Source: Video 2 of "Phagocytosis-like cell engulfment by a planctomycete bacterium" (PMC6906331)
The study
The authors describe 'Candidatus Uab amorphum', a marine planctomycete bacterium from surface seawater of Palau, using light and electron microscopy, feeding experiments and genome sequencing. Its cells are flat, round or oval, with granular cytoplasm, usually about 4–5 µm across.

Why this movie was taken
It is part of the basic description of how the living cells behave in culture with other bacteria. Single-panel, unlabelled transmitted-light time-lapse; no fluorescent marker, so grey shading is optical contrast only. According to the methods, light-microscopy time-lapses were made on an inverted microscope, with cells from a mixed (xenic) culture containing unidentified bacteria kept in glass-bottomed dishes for 1–5 days beforehand. No drug treatment is mentioned for this movie. The legend says "time-lapse (20×)", probably playback at 20 times real speed, but this is not explained; the frame interval is not stated and no clock is printed. The scale bar label is small and appears to read 5 µm.

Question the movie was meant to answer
What, if anything, happens between 'Ca. Uab amorphum' cells and the other bacteria around them?

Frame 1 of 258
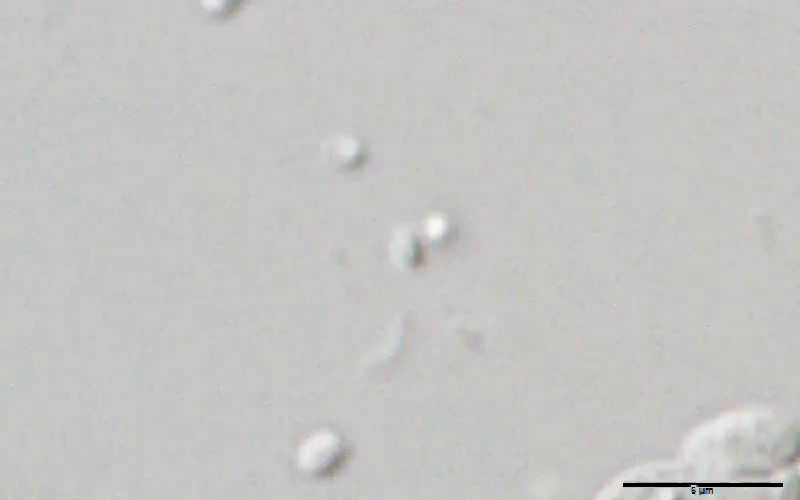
Two kinds of bacteria share this dish. The likely 'Ca. Uab amorphum' cells are the large, granular bodies crowded together at the lower right edge, at least two of them and only partly in view. The one most exposed spans over 3 µm, consistent with the usual 4–5 µm. Around them lie unidentified bacteria from the mixed culture, mostly compact round or oval bodies about 1–1.5 µm across, plus a faint, curved, rod-like form that may be another bacterium or debris.

Most bacteria feed by secreting enzymes and importing small molecules, because a stiff wall keeps the cell surface from folding around solid food. Planctomycetes are unusual: in other species the inner membrane can be deeply infolded, and Gemmata takes up large molecules, although they seem to reach only the space between its membranes and not by endocytosis (PMC5394234). The movie asks whether this planctomycete ignores its neighbours, collides with them, kills them from outside or takes them in.

For now the two populations are apart. Open medium separates the large cells from the small ones, and no contact between the two types is visible. Two small cells touch, either as neighbours or as a recently divided pair. The mottling inside the large cells shows uneven contents, but cannot tell ingested material from ordinary granules. A single frame says nothing yet about motility.

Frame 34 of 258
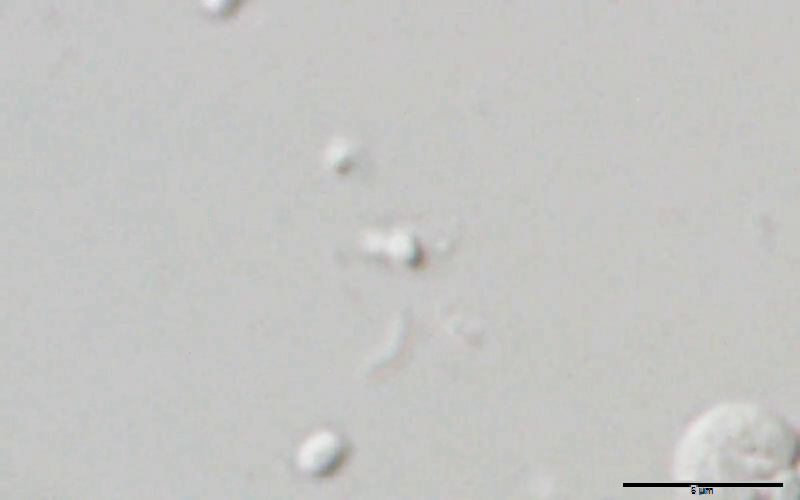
The large cells, probably 'Ca. Uab amorphum', are motile on the glass. One slides out of view within about the first dozen frames, while its neighbour stays and now presents a broader, rounder outline with coarse granules and pits. Part of that change is simply uncovering, but its contour also rounds after the neighbour has gone, suggesting a deformable envelope. The motor is unknown, and no flagella or other surface structures can be resolved.

The small bacteria move differently. The uppermost one appears round, then as a curved rod, then round again within about a micron of the same place, as expected of a rod attached by one end and tilting. The central pair consists of two unlike partners. One is compact and does not shift, so it is probably stuck to the glass. The other shows itself between frames 10 and 22 as a curved rod about 2 µm long that swings around the first, then from about frame 24 rests against its opposite side, by its own motility or Brownian motion.

Large and small cells still do not touch, so there is no sign yet of predation.

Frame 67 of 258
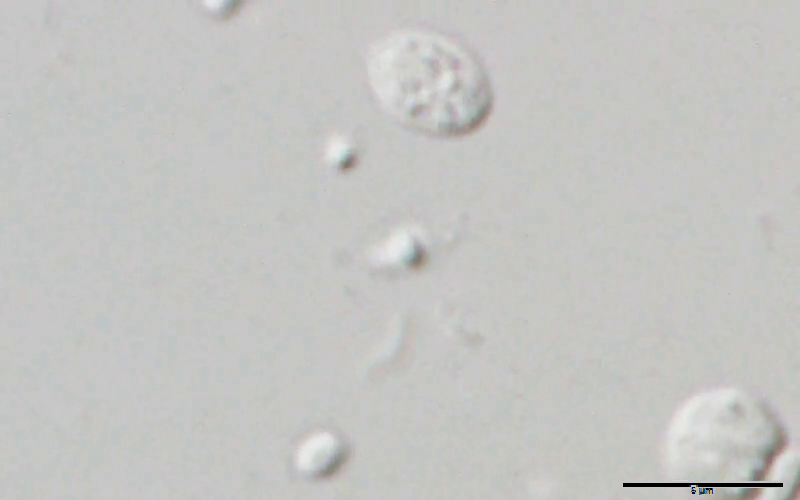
A second large, granular cell, probably 'Ca. Uab amorphum', has glided into the group of small bacteria, so its motility now brings it within reach of possible prey. It enters from the top edge around frame 51 and advances about 1.8 µm in the last six frames, coming to within roughly a micron of the nearest small cell while still moving. One approach cannot separate attraction from chance. Its outline changes from rounded to a 4 µm oval lying across its path, which suggests a pliable envelope, although turning could contribute. Its pits and granules could be vacuoles, reserves or earlier meals.

The uppermost small bacterium keeps tilting between blurred, rod-like and round views without leaving its spot, which supports tethering. The large cell at the lower right flattens, then rounds up again. The smooth, oblong body against it, present at the field's edge since the start, is perhaps a small bacterium or part of another large cell. No engulfment is visible.

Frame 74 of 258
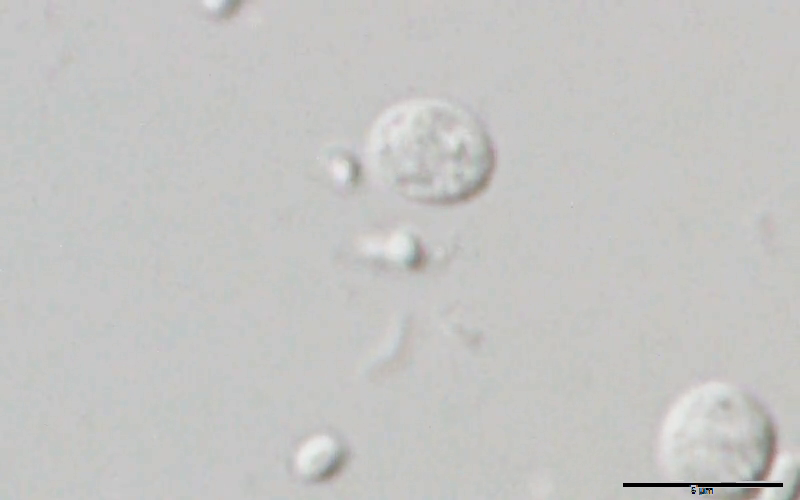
The large cell, probably 'Ca. Uab amorphum', has drawn level with the tethered small bacterium, so the two kinds of cell are now close enough to touch. It glides about 2 µm further, slowing from roughly 0.4 to 0.2 µm per frame as it comes alongside. Slowing could mean contact through unresolved surface material, a change of direction or a chance pause. The small bacterium keeps tilting, and at frame 72 its rod-like profile reaches or nearly reaches the large cell's margin. It then swings back, leaving a gap of about 0.2 µm, near the resolution limit. If they touched, the bacterium was not held firmly, and its continued movement gives no sign that it has been disabled.

The large cell's long axis turns from oblique to nearly crosswise while its outline passes through a rounder form, and its granules and pits rearrange. Turning and a pliable envelope probably both contribute. No pocket or extension is visible, and nothing has been engulfed.

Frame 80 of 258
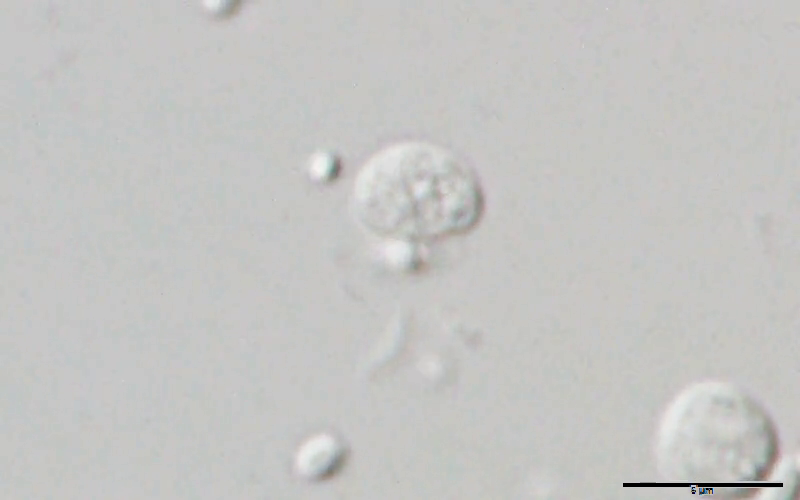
The large cell, probably 'Ca. Uab amorphum', passes the tethered bacterium and brings its leading margin against the central pair, making the closest encounter so far. At frames 75–77 the mobile partner lies flat beside the compact, stationary one as a rod about 2 µm long. The large cell glides about 1.3 µm, and its leading edge nearly stops over the last frame. There the margin flattens and then shows a shallow indentation facing the pair. A rigid envelope should not yield like this, so the surface is probably deforming, either pushed in passively or beginning to shape itself around the bacteria. A dark crease inside, running inward from this spot, could be a membrane fold or just rearranged granules.

Both partners still lie outside. The rod shortens from frame 78 to a blurred, compact form, through tilting or partial overlap by the large cell; this is not yet uptake.

The tethered bacterium's rod profile again reaches the large cell's flank, around frames 76–77, but it ends up free and still moving. The earlier slowing beside it therefore did not lead to capture, and proximity alone is not enough.

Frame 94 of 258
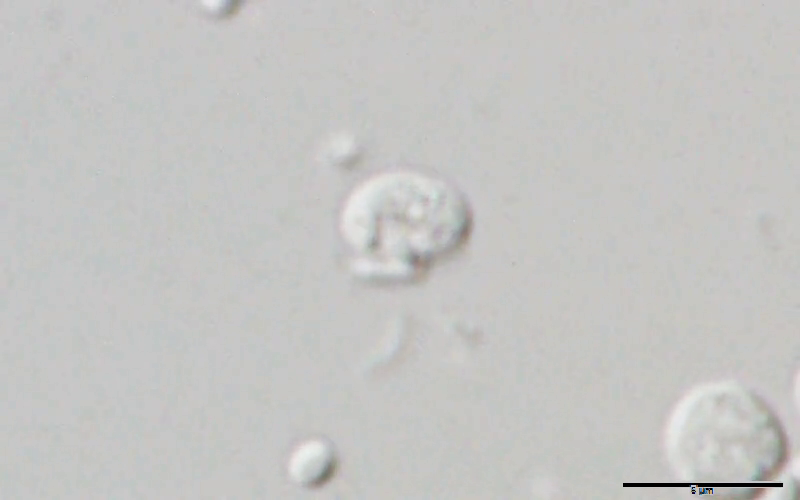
The large cell, probably 'Ca. Uab amorphum', stays with the pair it met and holds the rod closely, which makes capture more likely than a passing collision. Its glide drops to about 1 µm over 14 frames. From about frame 85 its margin bulges down beside one end of the rod, beginning to spread over the stationary partner. By frames 92–94 the rod lies sharp, about 2 µm long, along the indented edge, having probably tilted flat through adhesion or the pressing envelope. A dark crease now runs inward from the contact and borders a paler area. The paler area lies next to and partly over the stationary partner's spot, so that bacterium may show through; an early pocket is also possible. The rod remains visible at the margin, so uptake is not shown.

The tethered bacterium keeps swinging within about a micron of its usual place and touches or overlaps the trailing margin around frames 89–92, then separates, leaving a clear gap at frame 94. Contact there is brief, whereas contact at the leading margin lasts, which hints at local differences in adhesion or simply at chance orientation.

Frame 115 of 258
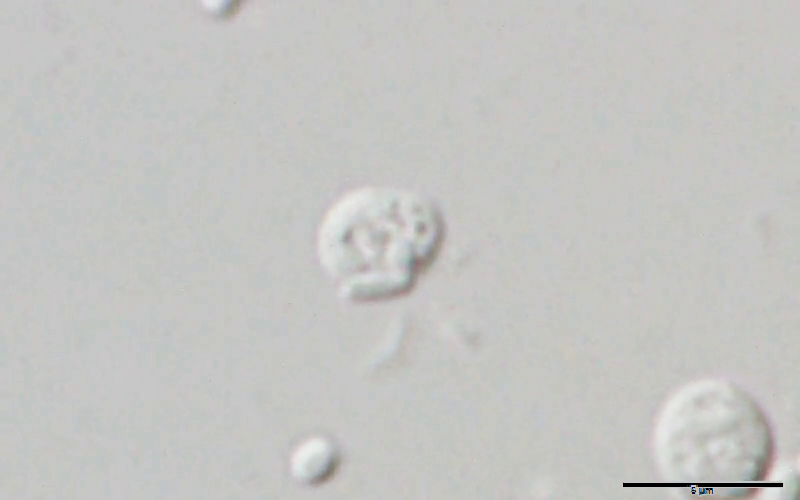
The large cell, probably 'Ca. Uab amorphum', keeps hold of the rod and settles over its stationary partner, which fits capture in progress but not yet uptake. It glides about 1 µm, mostly before frame 105, then almost stops. The rod travels only about half as far, so the cell's margin slides along it and brings it nearer the middle of the contact side. Forward pushing could move the rod too, but contact lasting 20 more frames makes adhesion more likely.

The rod stays about 2 µm long and sharply outlined along the edge, with no visible shrinkage or breakdown. Beside it a rounded swelling, clear around frames 102–105, gives way to a ridge running inward from one end of the rod. The ridge lies where the stationary partner has always been, and that bacterium's contrast never leaves this spot, so it is probably showing through a thin part of the large cell, under it or in a fold. Envelope folding at a forming pocket could add to the pattern. Small round pits become clearer farther back, possibly vacuoles.

The tethered bacterium, blurred but clear of the large cell at frame 94, is gone at frame 95. It probably swam off or left the focal plane, and nothing suggests it was captured.

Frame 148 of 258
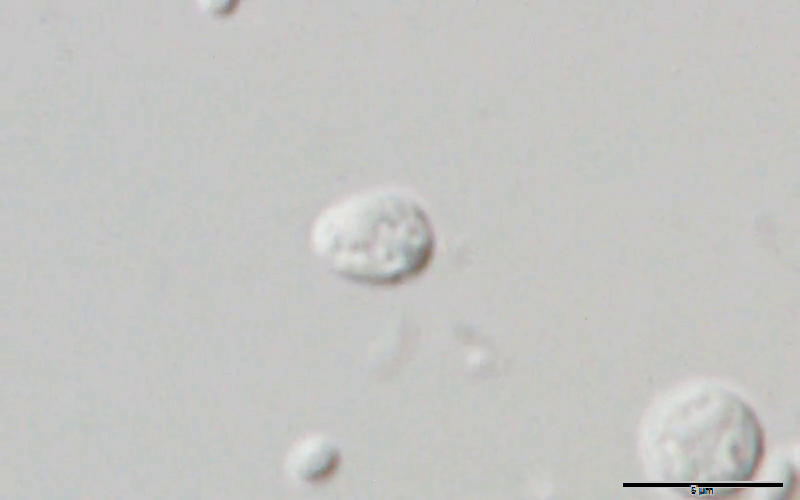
The large cell, probably 'Ca. Uab amorphum', now appears to take the rod in, turning prolonged contact into probable engulfment. Its envelope closes over the rod gradually: the margin draws level with one end of the rod between frames 121 and about 131, while at the other end a notch persists to frame 142, exactly where the stationary partner lies. The rod is a pale bar just inside the edge at frames 133–144. By frame 148 the contour is a smooth oval, about 4 by 3 µm, and only short pale pieces of the bar remain.

The last step is less certain than the first, because the focus shifts between frames 142 and 146: objects on the glass blur abruptly, and in the same frames the notch vanishes and the bar breaks up. The inward position of the bar before the shift is the firmer evidence.

The envelope probably folded around the prey, as in eukaryotic phagocytosis, though what drives it is unknown. No rod is seen leaving; the small body that comes and goes nearby is already present at frame 126, while the rod is still held. The rod could instead lie under the flat cell, and neither a sealed compartment nor digestion is visible.

The neighbouring large cell stays rounded, its internal ridges shifting, with no comparable uptake.

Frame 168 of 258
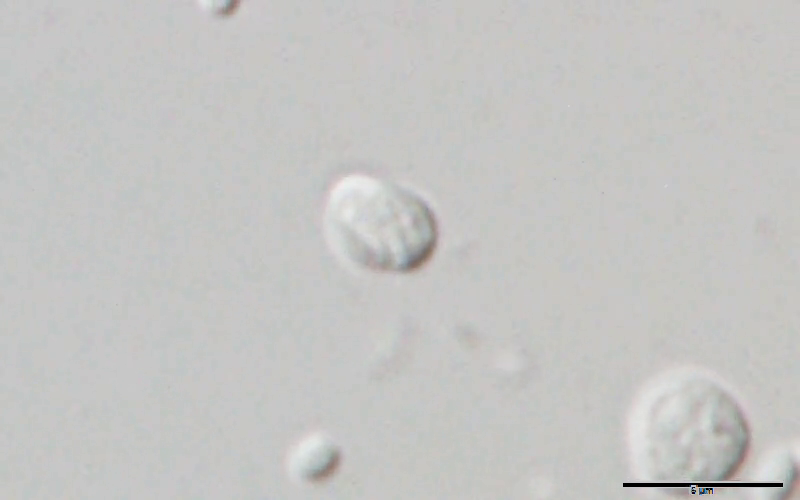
The large cell, probably 'Ca. Uab amorphum', keeps reshaping after closing over the rod, and no rod comes back out, which strengthens the case for uptake. It backs away about 0.4–0.5 µm from the side where it held the rod, and leaves nothing rod-like on the exposed glass. That argues against a rod stuck to the glass beneath it, though one clinging to its underside could travel along.

A short pale bar just inside the contact margin, possibly part of the rod, persists to about frame 151. By 155 it is no longer distinct, and from 158 oblique ridges and a groove cross the cell. The prey may be moving deeper or turning, or the envelope and cytoplasm may be refolding; digestion cannot be inferred. The cell's edge still covers the stationary partner of the rod, which does not move with it.

The cell shortens and broadens, with a blunt lobe and shallow notch opposite the former contact side, perhaps a new leading edge. The neighbouring large cell, still rounded, shifts about 0.4 µm, partly uncovering the oblong body beside it, which it has not engulfed.

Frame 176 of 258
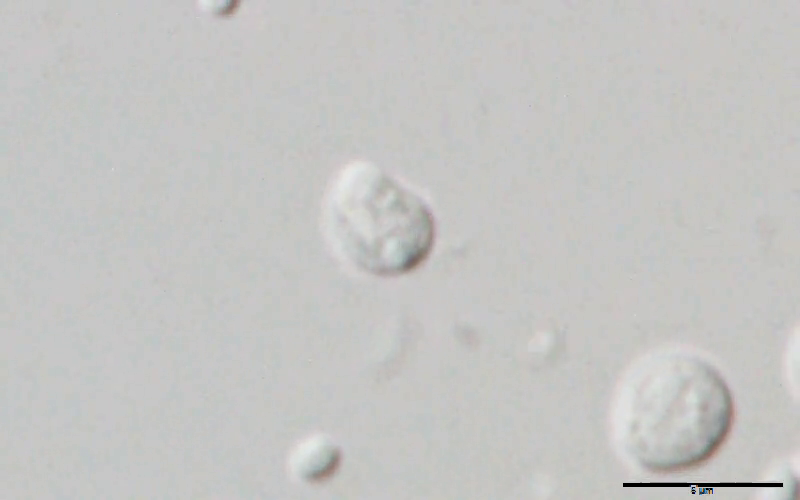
The large cell that closed over the rod, probably 'Ca. Uab amorphum', pushes out a lobe on the side away from the former contact. The lobe gains about 0.4 µm, mostly after frame 173, while the opposite margin stays almost in place, so the cell lengthens rather than simply gliding off. Cytoplasm is probably flowing into a yielding part of the envelope; whether this begins renewed movement is not yet clear.

Inside, the oblique ridges last until about frame 173, then give way to rounded granules and pits, including a pale body about 0.5 µm across near the former contact side. It lies over the spot of the rod's stationary partner, so it may be that bacterium showing through the cell's edge; a vacuole, rearranged cytoplasm or the rod turned end-on would look similar, and it does not establish digestion. No rod emerges.

The neighbouring large cell glides about 0.7 µm, staying nearly round, and separates from the oblong body, so that contact did not lead to uptake. Another pale, rounded margin, possibly a further large cell, enters beyond it from about frame 171.

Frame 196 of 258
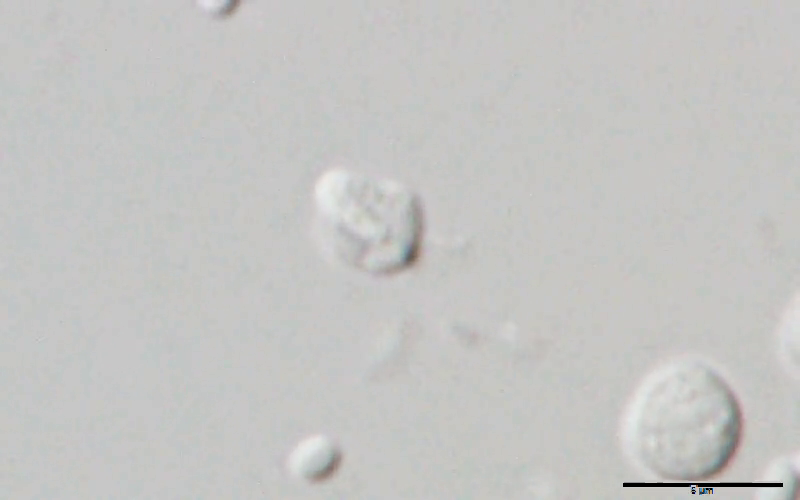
The large cell that closed over the rod, probably 'Ca. Uab amorphum', concentrates its broad lobe into a distinct knob, showing that its envelope can bend sharply in one place. The lobe narrows around frames 186–189, then by 193–196 is a rounded bulge about 1 µm across with a notch beside it, its tip displaced sideways by roughly 0.8 µm. The whole cell shifts only about 0.3 µm, so most of this is reshaping. Local pressure on a pliable envelope may drive it, although an internal compartment pressing outward, or turning, could look similar.

The pale body near the former contact side is still there at frame 184 and gives way to irregular ridges by about 190, when objects on the glass also blur. Its loss therefore says little, and it fits the stationary partner seen through the edge at least as well as swallowed prey. No rod emerges, and the prey's fate remains unresolved.

The neighbouring large cell lengthens slightly around frames 179–183, rounds up, then glides about 0.4 µm, mainly after frame 189. Its granules rearrange too, so internal rearrangement alone does not mark recent feeding.

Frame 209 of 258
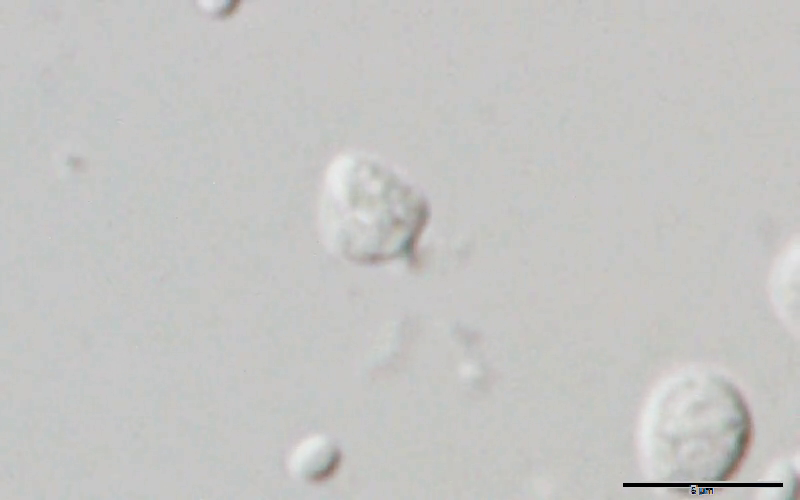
The large cell that closed over the rod, probably 'Ca. Uab amorphum', draws its body away from the former contact side but stays joined at one corner, which is pulled into a short, pointed tail. The tail begins to show around frames 200–203 and is clear by 205–209. Its tip lies on the stationary partner of the captured rod, which the retreating margin is now uncovering in its original place. The main margin retreats about 0.3 µm while the tip stays, so the pliable envelope is probably stuck to this bacterium and being stretched. The partner was therefore covered for many frames without being carried off.

At the opposite end the knob loses its notch and widens into the body, giving a wedge-shaped cell. The knob was therefore a reversible bulge, not a bud being pinched off, and cytoplasm probably moved into it as the body advanced. Granules keep rearranging, and no rod reappears.

The neighbouring large cell glides about 0.4 µm and develops oblique ridges without any visible capture. Ridges like those seen after the rod's closure are therefore not evidence of digestion.

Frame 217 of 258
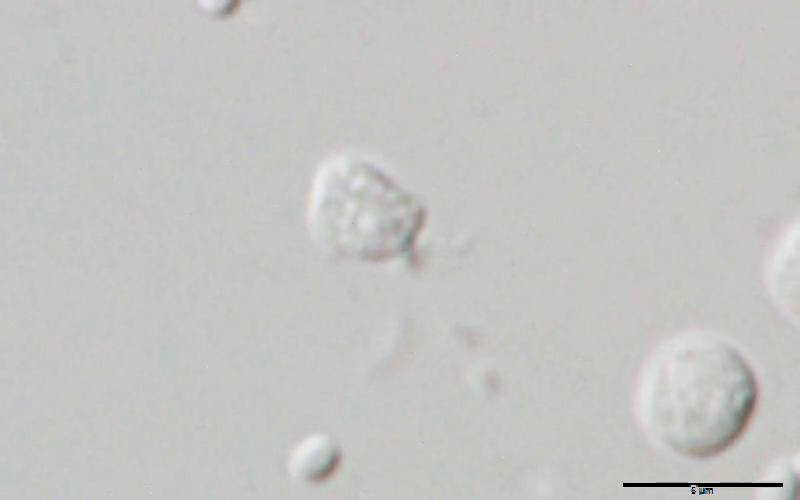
The large cell that closed over the rod, probably 'Ca. Uab amorphum', stretches further from the stationary bacterium at its tail tip, supporting the idea that it sticks there. The leading side advances about 0.4 µm while the tip stays put and the tail-side margin barely moves, so the front is probably pulling or flowing forward against local adhesion. The faint strand beside the tail was visible next to the cell before the tail formed, so it is not trailed by this retreat; it may belong to the stationary bacterium or be debris. No rod reappears.

The neighbouring large cell glides about 1 µm, fastest before frame 212, and rounds to nearly 4 µm across. Its oblique ridges give way by frame 212 to a smoother, finely granular surface, consistent with folds relaxing in a flexible envelope, although a focus change could contribute.

Between the two, the small loose body moves out about 2 µm around frame 212, then returns near its starting place, by Brownian motion, swimming or on an unseen tether. Neither large cell captures it.

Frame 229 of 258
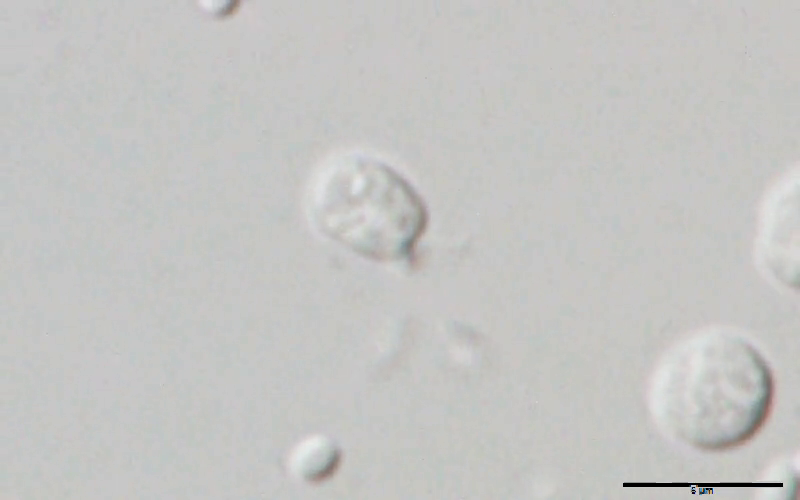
The cell that closed over the rod, probably 'Ca. Uab amorphum', stops stretching from its tail and relaxes into an oval, so the pull seen earlier was not sustained. Its leading margin makes almost no net advance. The tail-side margin instead swells by about 0.3 µm around frames 219–225, filling the wedge's straight flank, then settles back slightly. One corner stays joined to the stationary bacterium, which fits continued adhesion. Cytoplasm probably flows back as tension in the pliable envelope eases, though slight turning could contribute.

By frames 227–229 its granules give way to a few pale, oblong bodies and oblique ridges. One could be the rod, but such ridges recur without visible feeding, so the prey's fate is still unresolved.

The neighbouring large cell stays nearly still until frame 227, then shifts about 0.3 µm as a curved ridge appears inside it, again without capture. The further large cell glides about 1 µm, mostly after frame 223, and now shows internal ridges, supporting its identity.

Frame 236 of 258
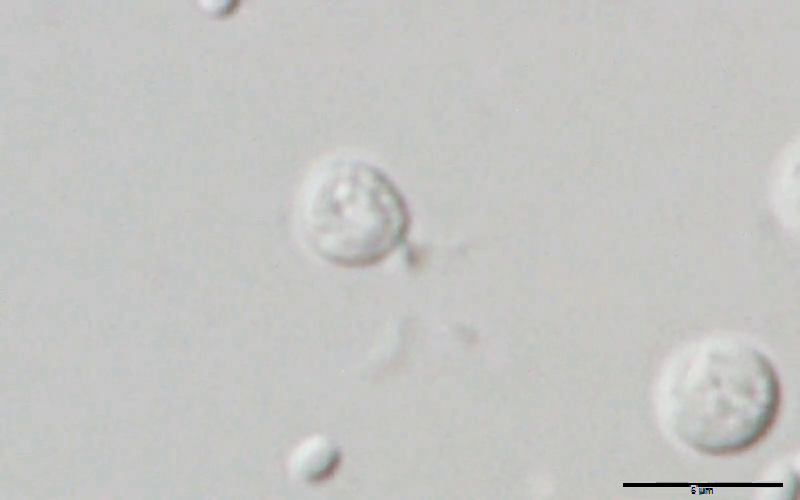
The cell that closed over the rod, probably 'Ca. Uab amorphum', rounds up and pulls its body away from the stationary bacterium, keeping only a thin neck to it. The tail-side margin withdraws by about 0.5 µm, mostly after frame 231, while the opposite side advances only about 0.3 µm, so it contracts as well as gliding. The bacterium does not move, consistent with an adhesion being drawn out as the pliable envelope recoils.

The pale oblong bodies lose their form by about frame 233, giving way to granules around a pale central patch. They were therefore too transient to identify as the rod, which has not visibly emerged.

The neighbouring large cell shifts only about 0.2 µm as its curved ridge breaks into pits, and the further one glides almost out of view. The small loose body wanders off without capture; the dark speck left where it hovered has been there since the start, so it is a separate object.

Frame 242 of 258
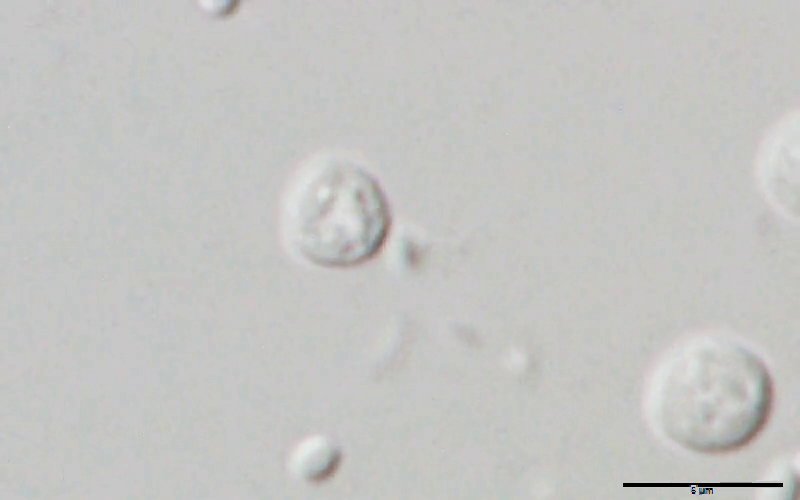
The cell that closed over the rod, probably 'Ca. Uab amorphum', separates from the stationary bacterium and leaves it on the glass. The neck is still visible at frame 238 and thins by 239. The cell then keeps only a blunt corner, which rounds off by 241–242 as the tail-side margin withdraws about 0.6 µm in total. This recoil supports a pliable envelope under local tension. The body left behind, roughly 1 µm across, lies where the compact partner of the captured rod lay before the large cell arrived. It is therefore most likely that same bacterium, uneaten, not torn-off envelope or waste. No rod lies beside it, as one did before contact, which supports the view that only the mobile partner was taken.

The cell's leading side also advances about 0.4 µm, so gliding contributes. Inside, the pale central patch becomes a sharper, branched area bordered by granules, possibly a vacuole or refolded envelope, but not identifiable as prey.

The neighbouring large cell glides about 0.3 µm, and another comes further into view, without captures.

